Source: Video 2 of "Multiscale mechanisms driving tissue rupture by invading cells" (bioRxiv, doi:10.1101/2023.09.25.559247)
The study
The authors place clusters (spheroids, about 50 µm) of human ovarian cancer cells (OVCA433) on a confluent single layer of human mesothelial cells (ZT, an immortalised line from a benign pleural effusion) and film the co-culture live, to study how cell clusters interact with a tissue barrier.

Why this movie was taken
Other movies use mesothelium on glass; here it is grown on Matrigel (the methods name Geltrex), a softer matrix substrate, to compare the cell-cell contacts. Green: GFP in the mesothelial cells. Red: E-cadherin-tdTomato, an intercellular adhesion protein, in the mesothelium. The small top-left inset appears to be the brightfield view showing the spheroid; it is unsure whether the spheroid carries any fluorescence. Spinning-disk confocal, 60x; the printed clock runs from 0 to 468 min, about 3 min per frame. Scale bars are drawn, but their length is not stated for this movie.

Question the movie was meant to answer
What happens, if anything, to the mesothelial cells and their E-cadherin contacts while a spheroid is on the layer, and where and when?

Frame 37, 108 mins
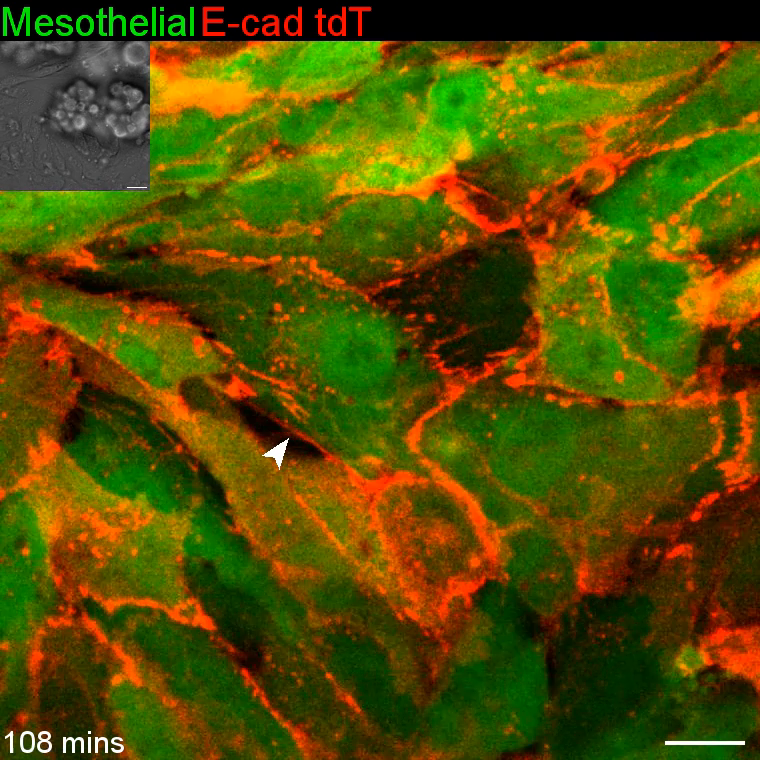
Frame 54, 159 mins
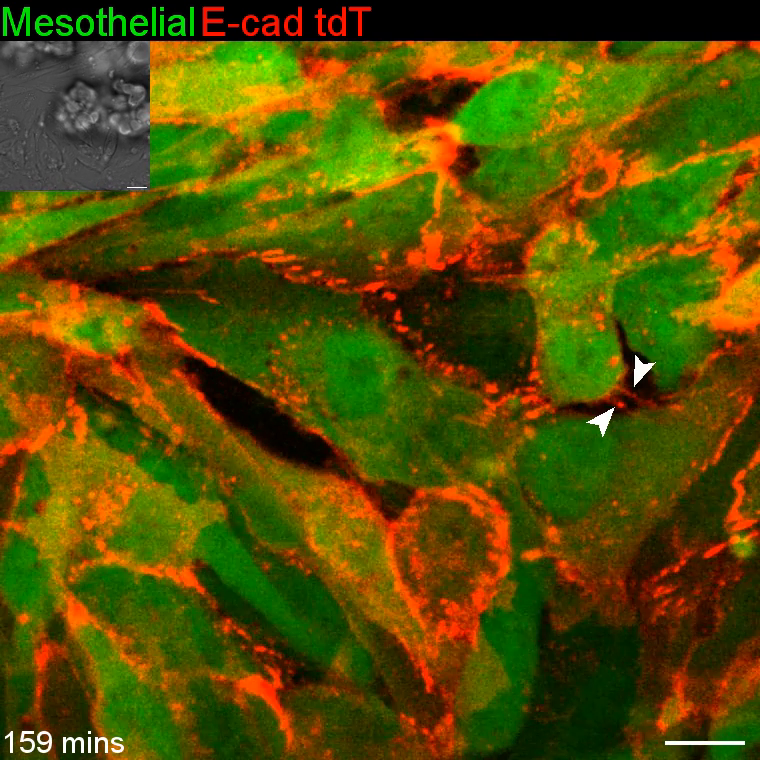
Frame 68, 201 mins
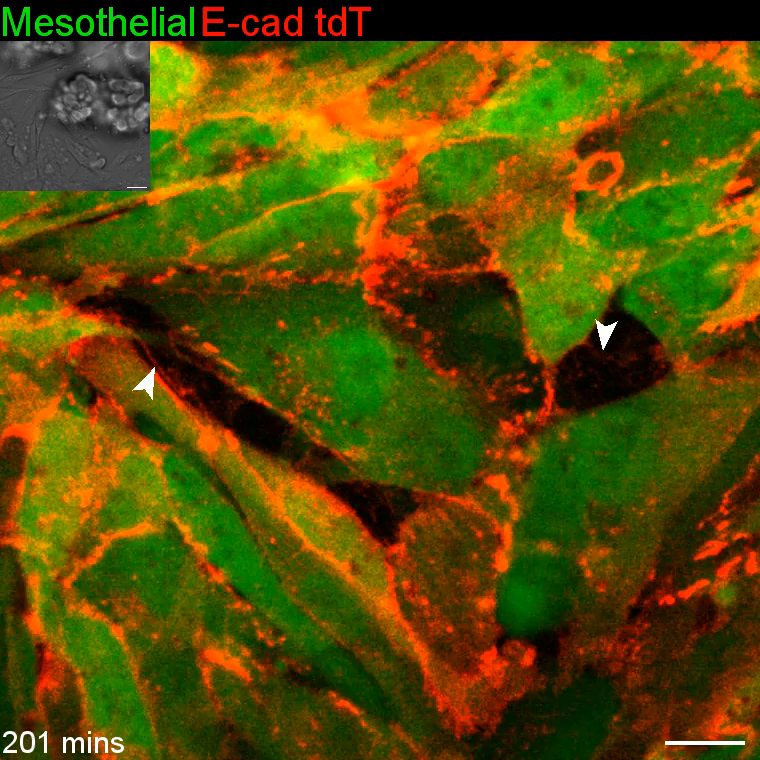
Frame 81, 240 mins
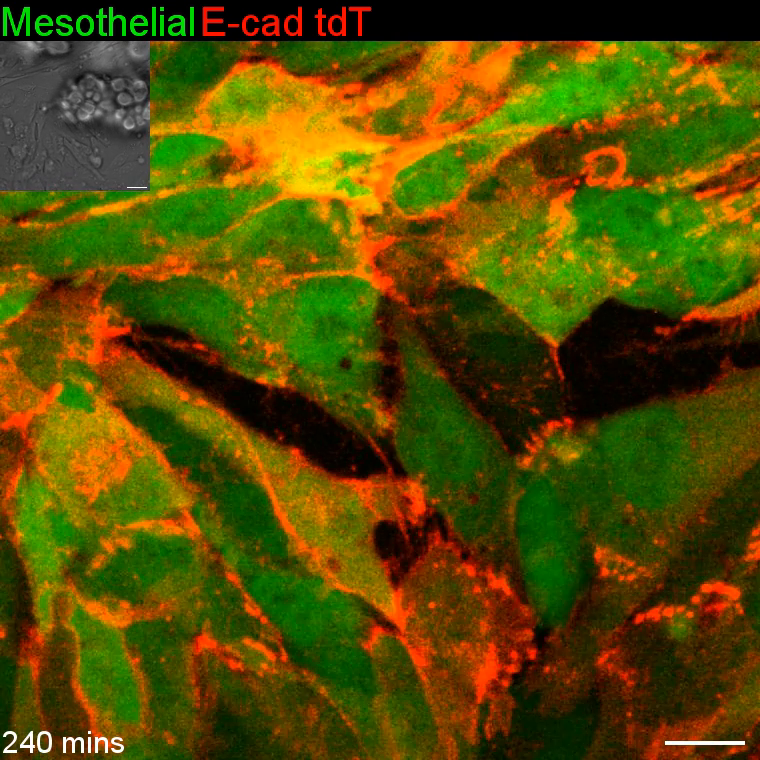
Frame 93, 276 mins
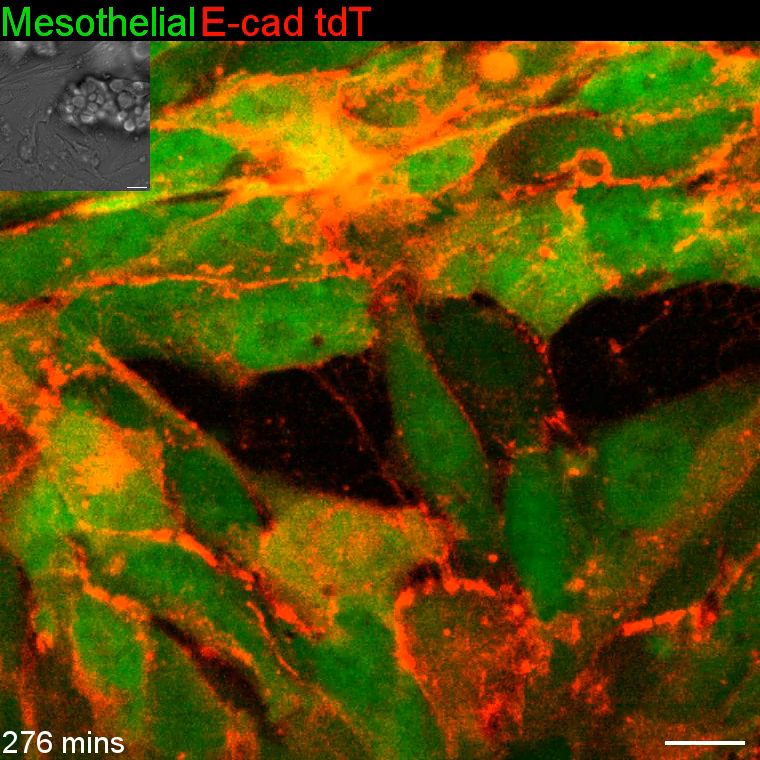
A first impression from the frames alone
E-cadherin contacts fail as parallel fibrils separated by small voids, then release abruptly. The contact beyond the lens is intact at 174 min. By 177 min it is a row of parallel E-cadherin-bearing strands with voids between them. The strands then clear, and the upper cell withdraws its extension within about one frame at 258-261 min. The border therefore delaminates at many points at once, while cadherin stays on the strands rather than disappearing first. Junctions under load are known to remodel. Loaded tethers that outlast the border and then recoil are an inference, because force was not measured.

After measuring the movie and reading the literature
Mesothelial contact frays; one strand outlives a retraction
Near an ovarian cancer cell cluster, one contact between lining cells opened within about three minutes into thin E-cadherin-bearing strands separated by gaps, as the authors already report; later one extension of a cell thinned and withdrew, and the strand along its edge could still be followed for about half an hour.

No test in this material measures force, cuts a strand, resolves height or omits the spheroid. What follows is about shape and timing; cause is untested.

A mesothelial layer must let go of itself before a tumour cluster can reach the matrix below. At one contact, the upper-left end of the first opening, the border is continuous until 174 min. In the next frame it is a gap crossed by thin strands bearing E-cadherin-tdTomato. The gap area in that box rises from 840 to 2328 px, its largest step in the movie, while global frame-to-frame change stays ordinary. A profile across the gap has three red peaks. Red signal does not fall in the preceding half hour, although saturation would hide a small loss.

That half is real and is the authors' own result. They describe fibrillar bridges and microvoids, name the process cell-cell contact crazing, cite this video for it on Matrigel, and placed arrowheads on this site. Video 1 shows it clearly on glass. It is not universal: in Video 3 the opening grows as rounded holes without a clear row of strands.

The second half needs correcting. The withdrawal at 258-261 min happens elsewhere, on an extension between two openings, and it is not simply abrupt. The extension narrows from 44 to 16 px by 255 min, then to 2 px, and is gone at 261 min. A strand lying along its edge is present before and after, so no visible tether breaks.

My first reading, that the strand then stayed put for over an hour, did not hold. A kymograph shows it drifting by about 9 px, fading, and merging with another line near 285-291 min, after which a cell process covers the place. It can be followed for about half an hour. Nor is leaving a strand the rule: by eye, 2 of 12 one-frame openings in this movie clearly did so, 3 were doubtful and 7 did not. One mesothelial tail in Video 4 behaves similarly. I infer ordinary tail retraction leaving a retraction-fibre-like residue; hidden failure at the tip remains possible.

The strands also carry cytoplasmic green, so brightness alone does not show that cadherin bonds bear load. The authors' RhoA-T19N comparison is better evidence that contractility matters to their formation.

Related structures are known: endothelial borders leave finger-like protrusions as they retract, and E-cadherin-dependent tethers join separating tumour cells. All three supplementary figures were viewed; none shows the withdrawal. What remains beyond the paper is one strand that outlasted one withdrawal, a small point.

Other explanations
A loaded tether breaks and the cell recoils (first reader): for, the last step takes one or two frames; against, thinning came first, no visible strand breaks, the one seen survives; an attachment failing out of focus or between frames is not excluded. About 20%.
Overlapping lamella drawn off existing retraction fibres at 177 min: for, opening in one frame, strands contain green and run at 45-50 deg, roughly along the diagonal border; against, in Video 1 voids grow in line along a cell border. About 25%; needs z-sections.
E-cadherin removed first (endocytosis): against, no red decline at frames 50-59; saturation and 3 min sampling leave small losses open. About 10%.
Focus, drift or splice artefact: against, steady difference and intensity; vertical jitters of 1.7-2.9 px occur at 79-82 and 89-90, outside both event steps. Under 5%.
Dynamics unrelated to the spheroid: serrated contacts exist at 0 min and no spheroid-free control is available. Not excluded.

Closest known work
Source preprint 10.1101/2023.09.25.559247 (opened): the same fibrils in the same movie; no account found of the extension's withdrawal.
PMC2845098 (opened in passages), nearest outside paper: endothelial discontinuous junctions appear within minutes as one border retracts and leaves finger-like protrusions; other cell and cadherin, no spheroid, reversible.
PMC5862898 (opened in passages): E-cadherin-dependent membrane tethers between separating 4T1 tumour cells, each from one cell.
PMC11525174 (opened in passages): cracks along cell interfaces in stretched MDCK layers; imposed stretch, no such strands in the passages read.
PMC8337086 (abstract only): mesothelial retraction during clearance.
Left as new: only that one strand remained followable for about half an hour after an extension withdrew.

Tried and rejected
Drift, splice and intensity checks found nothing at 59-60 or 87-88. Structure-tensor coherence did not separate fibrils from intact contact (0.59 before, 0.33 after), so unused. The 87-88 release is not the largest opening in its box or field. My earlier idea that the strand persisted for over an hour in place was rejected by the kymograph. Placing the spheroid over the site from the inset was not possible: bar-to-field ratios differ (20 of about 144-148 px against 79 of 760) and lengths are unstated. Counting strands over all openings gave a minority, 2 of 12 clear; that count was by eye.

